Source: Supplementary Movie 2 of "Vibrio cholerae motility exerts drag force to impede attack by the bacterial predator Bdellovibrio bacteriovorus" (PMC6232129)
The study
The authors look for genes of the cholera bacterium Vibrio cholerae that change how sensitive it is to Bdellovibrio bacteriovorus, a small bacterium that preys on other Gram-negative bacteria by attaching to them and entering the periplasm. They use mutant screens, competition assays, flow cytometry and microscopy.

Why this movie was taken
To watch live predator and prey cells together. It shows V. cholerae infected with B. bacteriovorus, in phase contrast with a 90x objective. There are no fluorescent markers. It is a single panel, a zoomed-in portion of the wider view in Movie 1, played at 0.25x speed. A red arrow marks a predator-prey interaction of interest. Both species can swim. V. cholerae is a curved rod; the paper approximates the predator as a smaller cell, about 0.3 by 1 µm. The exact strains (probably wild type), medium, time after mixing and frame interval are not stated for this movie. No clock or scale bar is visible in the frames supplied. Movie 4 shows uninfected V. cholerae for comparison.

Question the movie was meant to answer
What do the cells marked by the arrow do, and how do they move compared with other cells in the field?

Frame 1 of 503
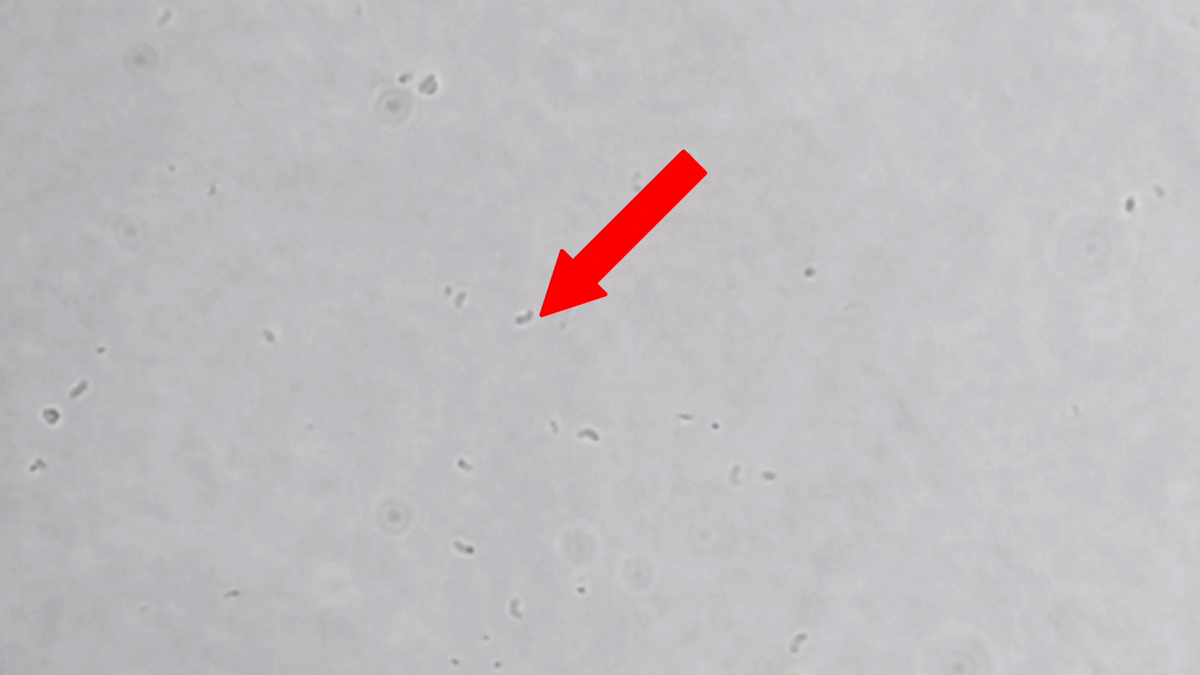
Two swimming bacteria share this fluid. Vibrio cholerae, the prey, is a curved rod driven by a single sheathed polar flagellum; in buffer it averages about 90 µm/s and swims by run, reversal and flick (PMC8478464). Bdellovibrio bacteriovorus, the predator, is smaller and also swims with a sheathed polar flagellum, so speed alone may not separate the two. From other work, an attack-phase predator collides with a Gram-negative cell, holds on by the pole opposite its flagellum, and at first may let go. If it commits, it squeezes through the outer membrane and wall into the periplasm, where it rounds the host into a bdelloplast and digests it. The movie probes the early encounter: what a marked pair does, and whether contact changes how the cells move.

At this moment the cells are sparse and mostly separate, so encounters depend on swimming and chance collision. Comma-shaped rods are recognisable as V. cholerae, while the smallest dots and short rods could be predators or prey seen end-on. The arrowed body is a short, bent rod with a slight constriction, which fits a predator attached to a vibrio but equally a curved or dividing vibrio. A few compact, rounded bodies elsewhere may be bdelloplasts or clumped cells. Phase contrast does not resolve flagella or the attachment site here, so only the coming motion can show whether the arrowed parts travel as one.

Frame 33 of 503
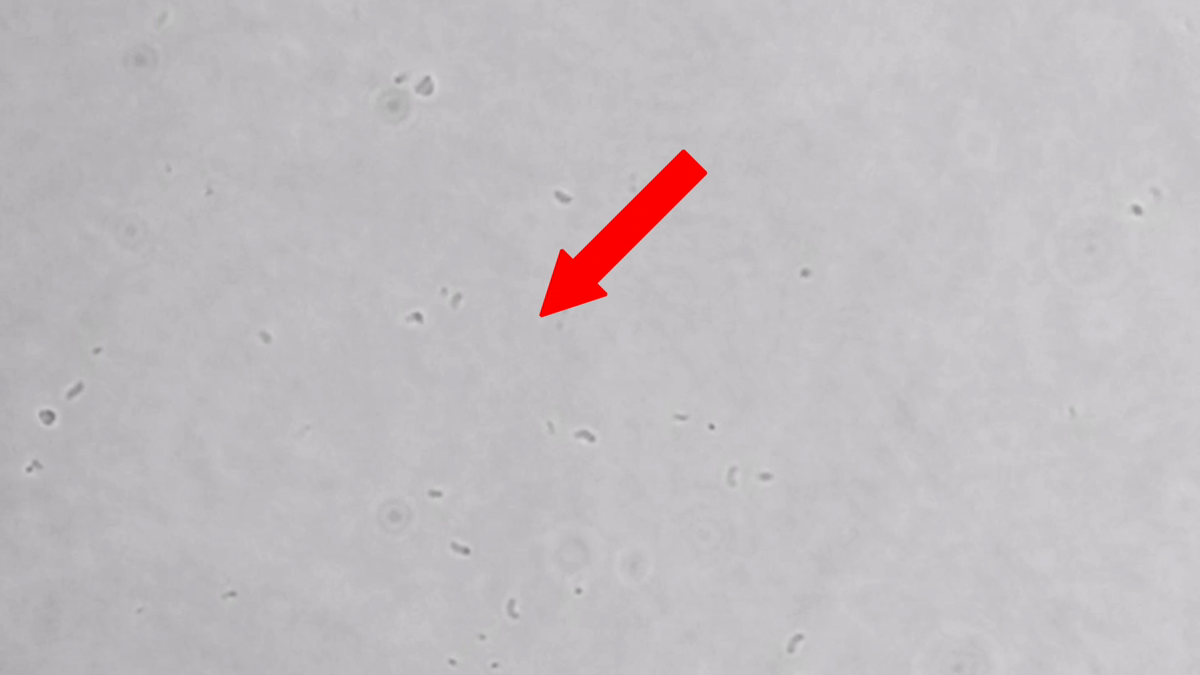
The arrowed body is under active propulsion, and its parts travel as one unit. It leaves its starting place and curves clockwise past a near-stationary pair of cells in uneven steps, while its long axis keeps swinging between side-on, compact and bent views. Most other cells only jitter in place without net displacement, so they are probably stuck to the glass, and flow cannot explain this motion.

This turning fits thrust applied off-axis, as when an attached predator's flagellum still rotates, perhaps alongside the prey's own. It does not require one: uninfected V. cholerae in Movie 4 also curve this way, some with the axis about 40° off the path. A lone curved vibrio rolling near the surface therefore remains possible, since no boundary between two cells is resolved.

A second body emerges from behind the arrow and also turns as it travels, so the behaviour is not unique to the marked body. A third cell stays put, then sets off late in the interval.

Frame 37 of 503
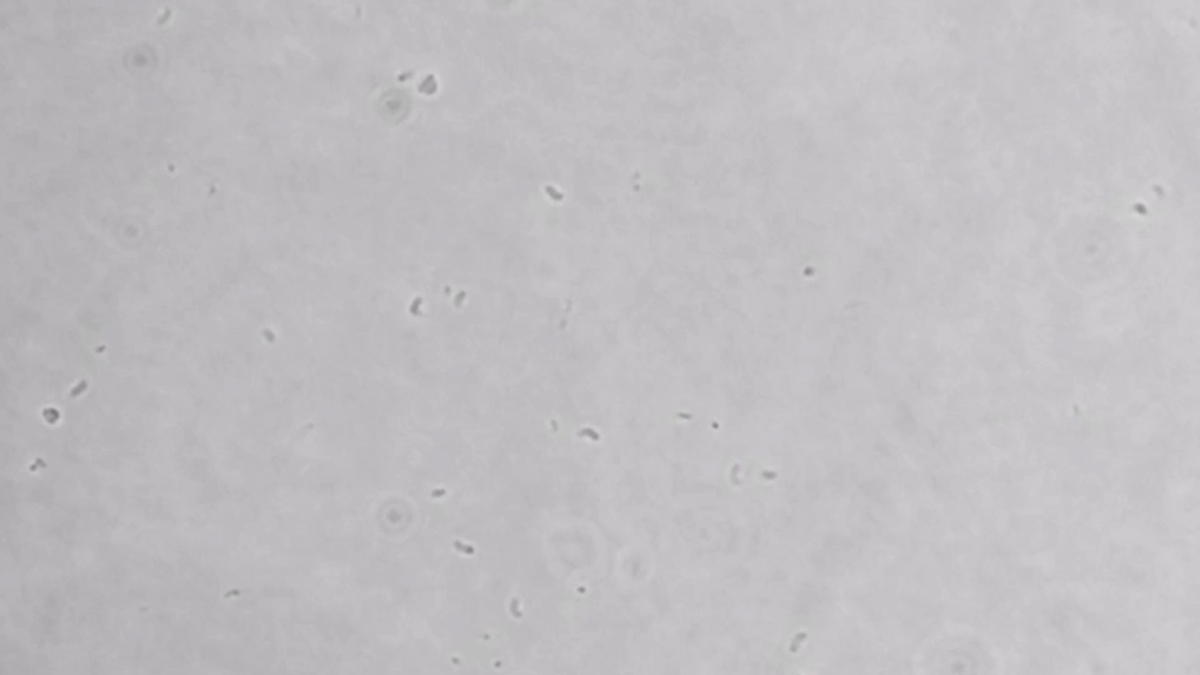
The marked body is still propelled, but over this very short interval it reorients more than it travels. Beside the near-stationary pair, it swings from a compact, roughly side-on outline to an upright, bent one and shifts by about half a body length. The neighbouring pair barely changes angle and does not move away from its place, so flow is unlikely to be turning the marked body. A strong turn with little travel fits off-axis thrust, possibly from an attached predator, though a curved vibrio rolling or slowing near the glass would look similar.

The second mover advances about as far and turns only slightly in the same time, so the two active cells differ in how much they turn. Neither body visibly splits or rounds up, so these frames show no detachment or bdelloplast formation. The faint small bodies now visible where the arrow lay were at least partly hidden by it, so they cannot be counted as new arrivals.

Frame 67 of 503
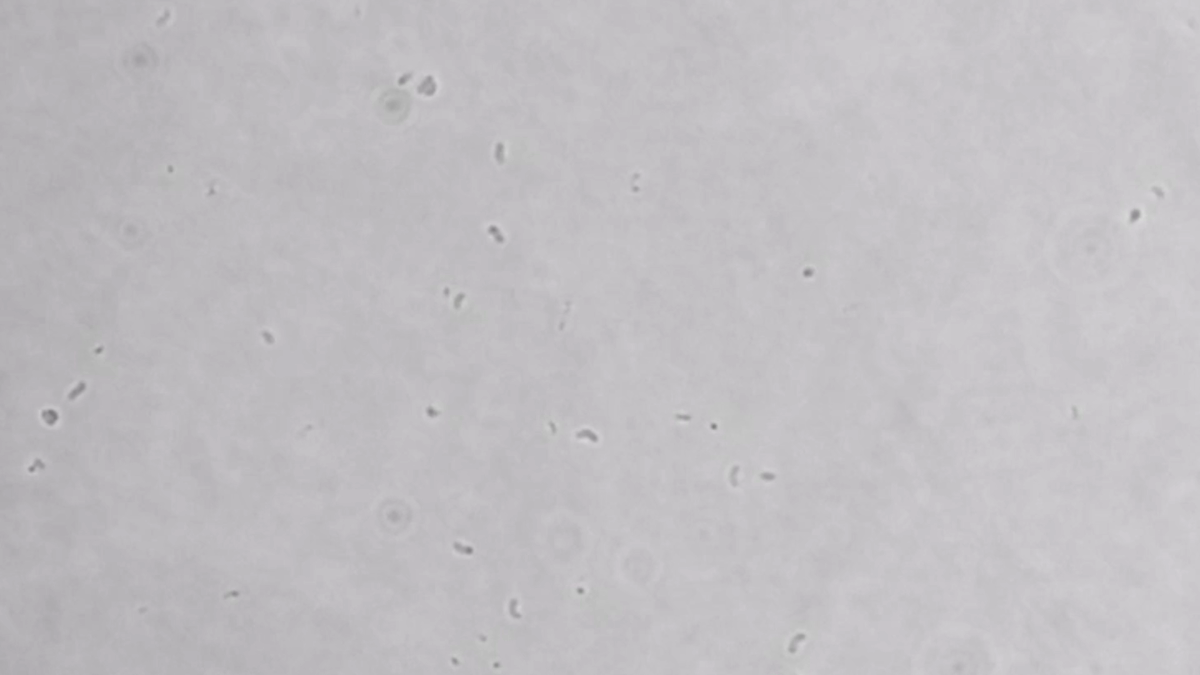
The marked body keeps swimming as one unit, looping clockwise around the near-stationary pair and ending about five body lengths from where it began this interval, while that pair and most other cells stay in place. It turns end over end as it goes: a two-lobed outline collapses to a compact spot, then reopens at new angles. Because the lobes return at similar spacing, the compact views are probably end-on glimpses and not bdelloplast rounding. Two lobes travelling together fit a vibrio carrying an attached predator, though a bent or dividing vibrio could look alike.

The second mover also swings crosswise and back upright as it advances, then nearly stops. The third cell, a smaller rod, reorients first, then swims steadily on a gentle anticlockwise bend before nearly pausing at the end. All three active cells reorient as they move, so turning alone does not mark out a predator-prey pair. Poorly aligned thrust could produce it in the marked body; prey rolling near the surface could produce it in any of them.

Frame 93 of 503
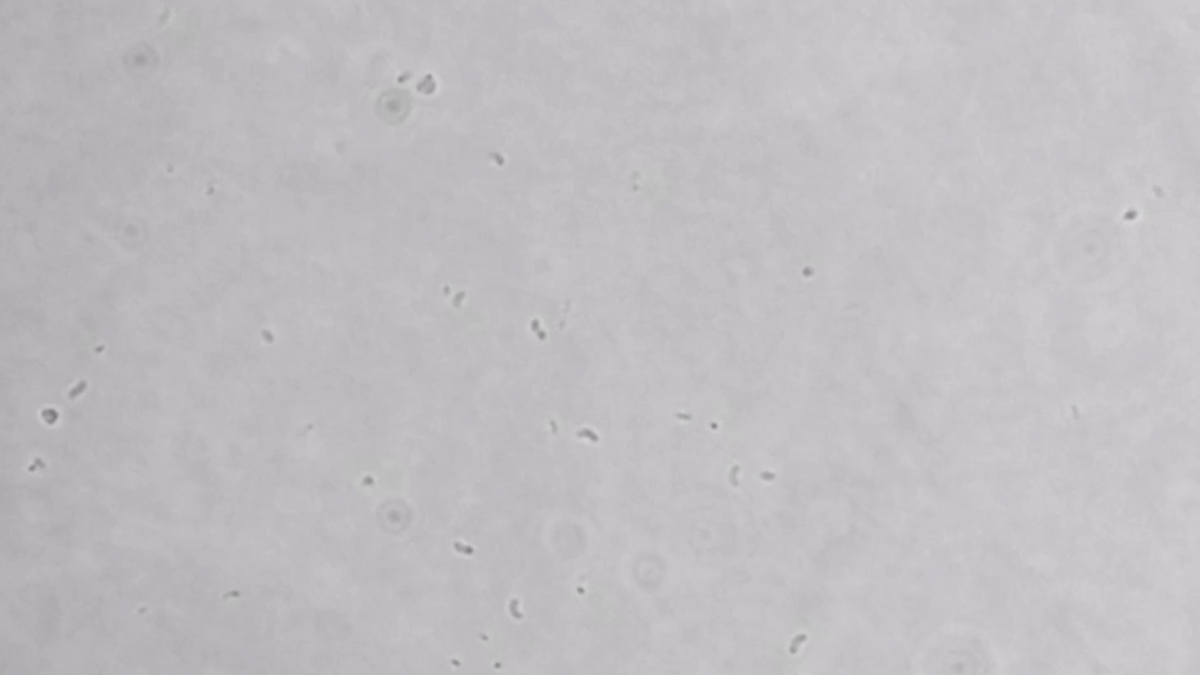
The marked body, followed by continuity now that its arrow is gone, is still swimming as one unit and covers about five body lengths. Its path keeps bending clockwise past the near-stationary pair, fastest at first and easing slightly as it passes the faint row of bodies, without clear contact. Its axis swings from diagonal to upright, tilts the opposite way, then returns to diagonal, ending across its path. The two lobes and the notch between them persist, so they stay joined, as expected for a vibrio carrying a predator. A bent or dividing vibrio remains possible.

The second mover swings crosswise early, then barely moves until a late turn. Its thrust has probably fallen, or the glass is holding it.

The third cell leaves its near-pause by backing almost along its own path, which suggests a flagellar reversal. Before it the path bent anticlockwise; after it the cell curves clockwise, like the marked body. A single polar flagellum near glass should do this, because reversing its rotation also reverses the bend: V. cholerae forward runs along the bottom surface curve to the right (PMC8478464). The clockwise curving alone is therefore weak evidence for predation; the marked body's mismatch between axis and path is somewhat more suggestive.

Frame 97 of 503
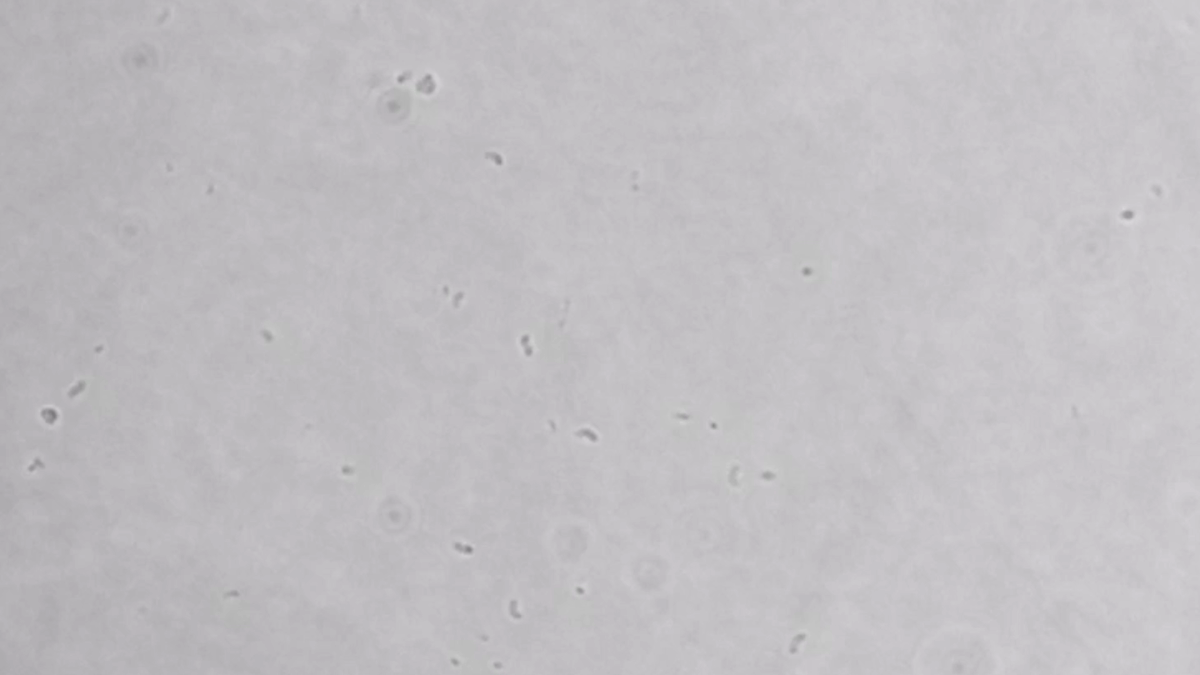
The marked body is still being propelled as one unit. It covers about one body length, moving away from the faint row it had slowed beside, so that approach led to no lasting attachment. Its axis swings partway toward upright but still lies well across the path, and the two lobes stay joined at the notch. Thrust from an attached predator's flagellum, probably not in line with the prey, would explain this sideways travel; surface drag on a lone dividing vibrio could also do it.

The third cell, as far as I can follow it, travels slightly farther and opens from a compact spot into a short rod, so the marked body is not unusually slow. A bent cell farther off, probably the second mover, instead turns almost in place and shows a clearer comma outline, as a vibrio held near the glass might.

All this motion comes early; the final near-identical views are probably repeated frames from slowed playback, not a pause.

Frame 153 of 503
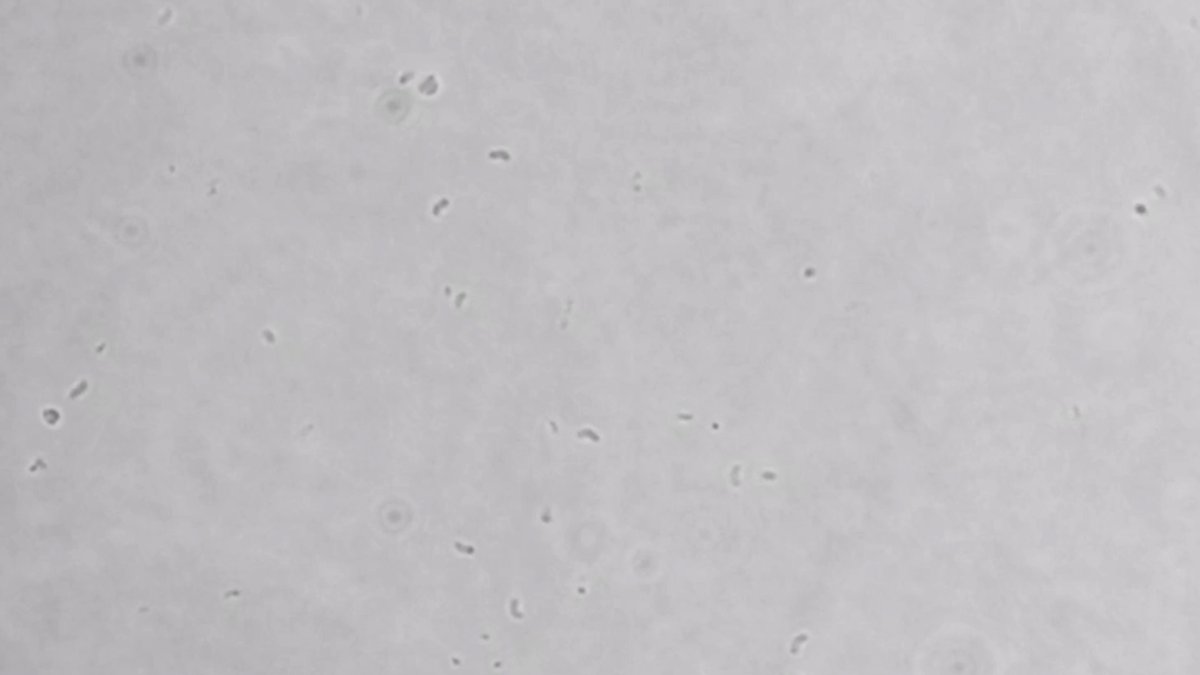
The marked body, still one swimming unit, completes its clockwise loop and passes over or against the same near-stationary rod-and-dot pair it first circled. It first swims past below, nearly stalls there, overlaps the pair briefly, then accelerates away beyond it. The pair stays in the same place and arrangement afterwards, so the meeting captured, detached or displaced nothing visible. The marked body probably crossed at a slightly different depth, or bumped without adhering. It turns repeatedly and shrinks to a dark spot both before and just after the crossing, then reopens with two joined lobes, as expected for an end-on view, not bdelloplast rounding.

The third cell covers nearly twice that path on a broad arc that almost reverses its heading. Both bend clockwise, so glass-induced curving remains likely. Its smaller outline and speed fit a free predator, though a short or foreshortened vibrio is possible. A load such as an attached predator could explain the marked body's slower, uneven progress, but V. cholerae alone also slows often in mid-run (PMC8478464).

The bent cell, the second mover, rotates slightly and then holds still, apparently stuck.

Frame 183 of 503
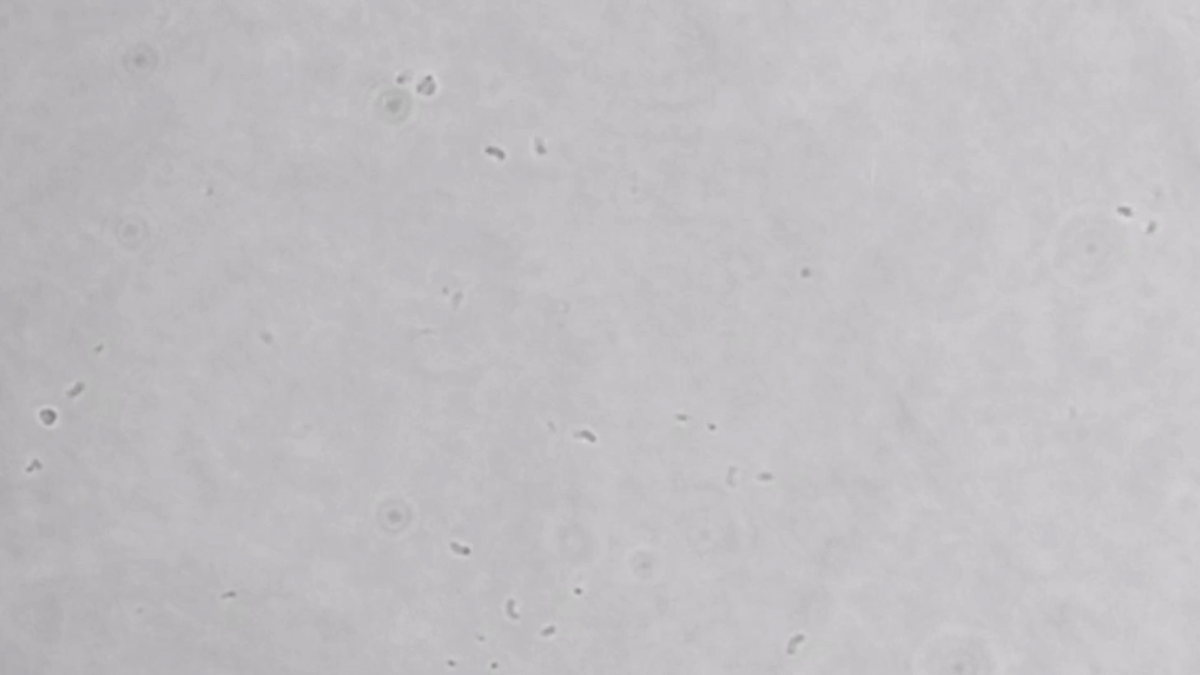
The marked body keeps swimming as one unit, arcing clockwise around a curved vibrio that stays put: the second mover, which has been idling here. It climbs toward this cell, slows slightly, passes with almost no visible gap, then surges beyond, covering between six and seven body lengths. The vibrio tilts only slightly and is neither carried along nor displaced, so this close approach led to no lasting attachment.

The marked body's axis now turns progressively with its path, usually angled ahead into the bend, rather than tumbling end over end. Thrust is therefore more regular than before, which weakens continuous off-axis propulsion by a predator; a single flagellum near glass could produce this arc. Its two lobes stay joined until it dims and turns upright, but many cells fade then, so focus or compression may contribute.

The third cell bends the same way, skims past a stationary dot without stopping, then slows nearly to rest. Another swimmer enters from the far edge and approaches a compact body that opens into a short rod; contact is not visible.

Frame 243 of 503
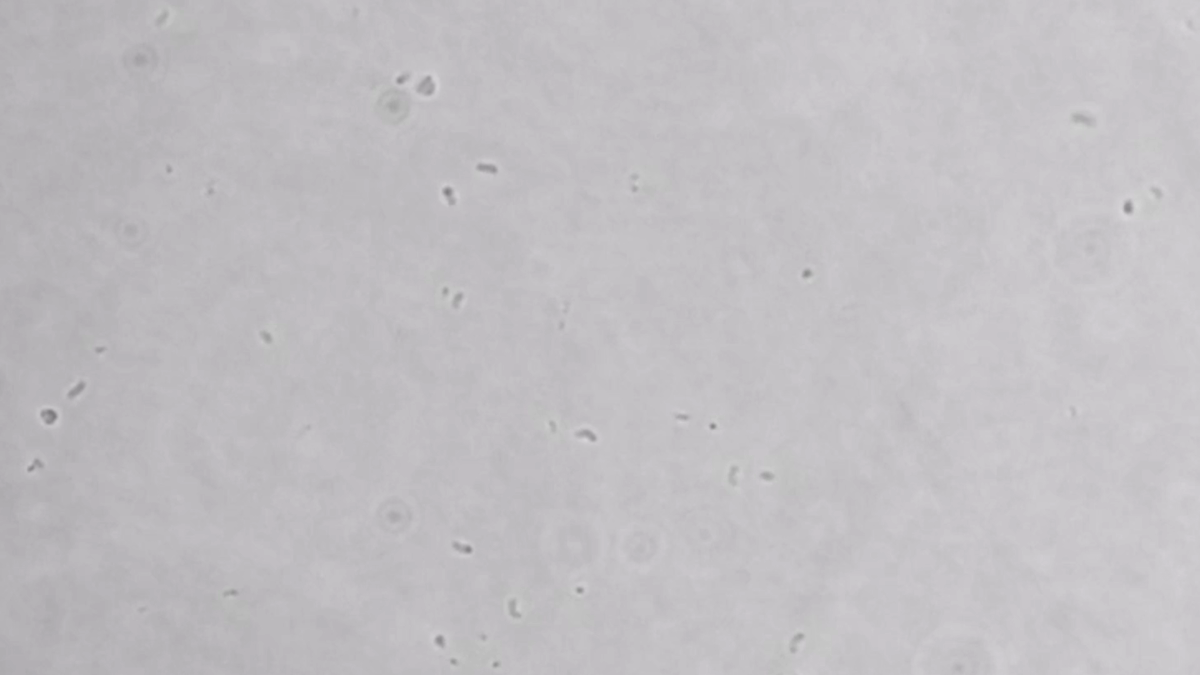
The marked body, still propelled as one unit, reverses its swimming. It surges away from the vibrio it had circled, slows to a short step, then backs up along nearly the line it came from, passes that vibrio with almost no gap and leaves on the far side, covering about ten body lengths. Until this turn its path bent clockwise; afterwards it bends anticlockwise. Both changes together are what one polar flagellum near glass would give when its motor switches direction, and V. cholerae does swim by run and reversal (PMC8478464). A predator is not needed to explain the return.

Around this pass the vibrio shifts about one body length sideways, away from the passing swimmer, and is then left behind. That fits a bump or the swimmer's flow, with no lasting attachment. The two outlines stay distinguishable throughout, the marked one with a dark compact lobe, so a swap is unlikely.

The marked body shrinks to a dark spot, then reopens bent and two-lobed with one end darker, again suggesting end-on turning.

The third cell rests, swims off on an arc, then backs almost along its own path, again a likely reversal.

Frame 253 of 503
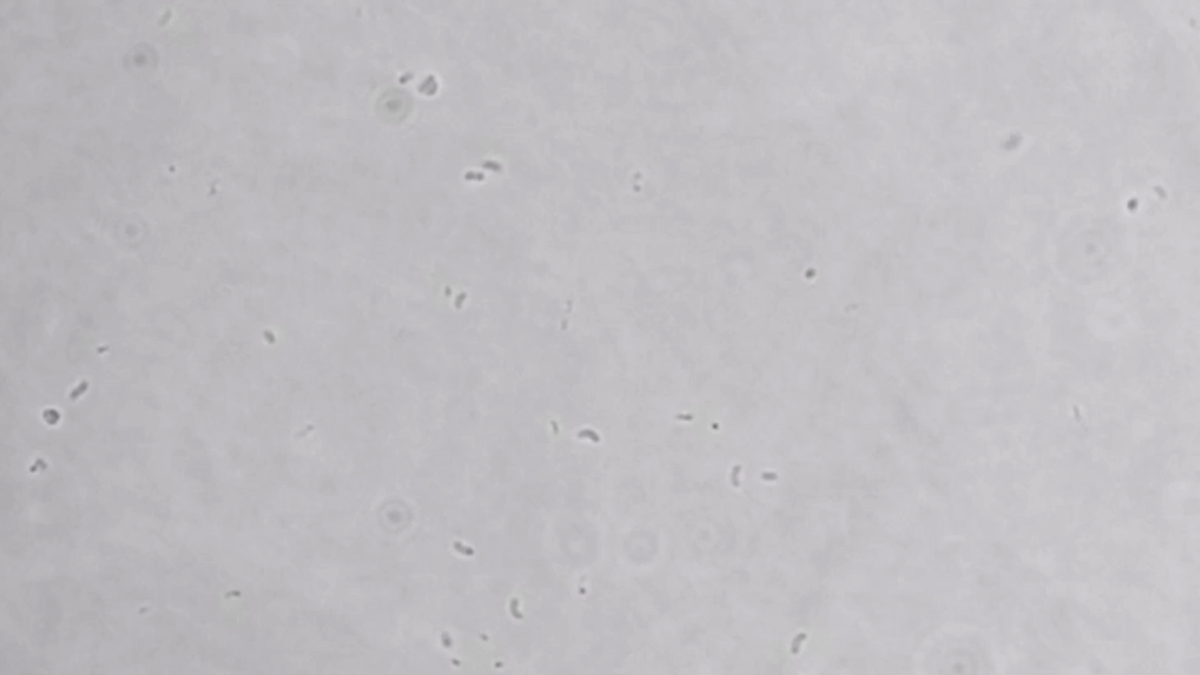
The marked body reverses again and swims back toward the vibrio it has just left. It first swings from steep to diagonal with little travel, then retraces its way, advancing about one and a half body lengths as its axis levels out. It ends partly alongside the vibrio with no clear gap between them. Its two lobes stay joined and now look similarly dark, so the earlier uneven darkness was probably tilt. The vibrio keeps its place and tilts only slightly, which shows proximity but not attachment; earlier passes ended in separation.

A second reversal explains this return more simply than attraction to that vibrio. In other work, backward runs of V. cholerae are much shorter than forward ones (PMC8478464), which would make such a quick turn back unsurprising.

A separate curved rod covers roughly twice the distance, turning its axis and blurring as it goes, so it is probably leaving the focal plane. Because it also reorients strongly while swimming faster, the marked body differs more in net progress than in turning itself.

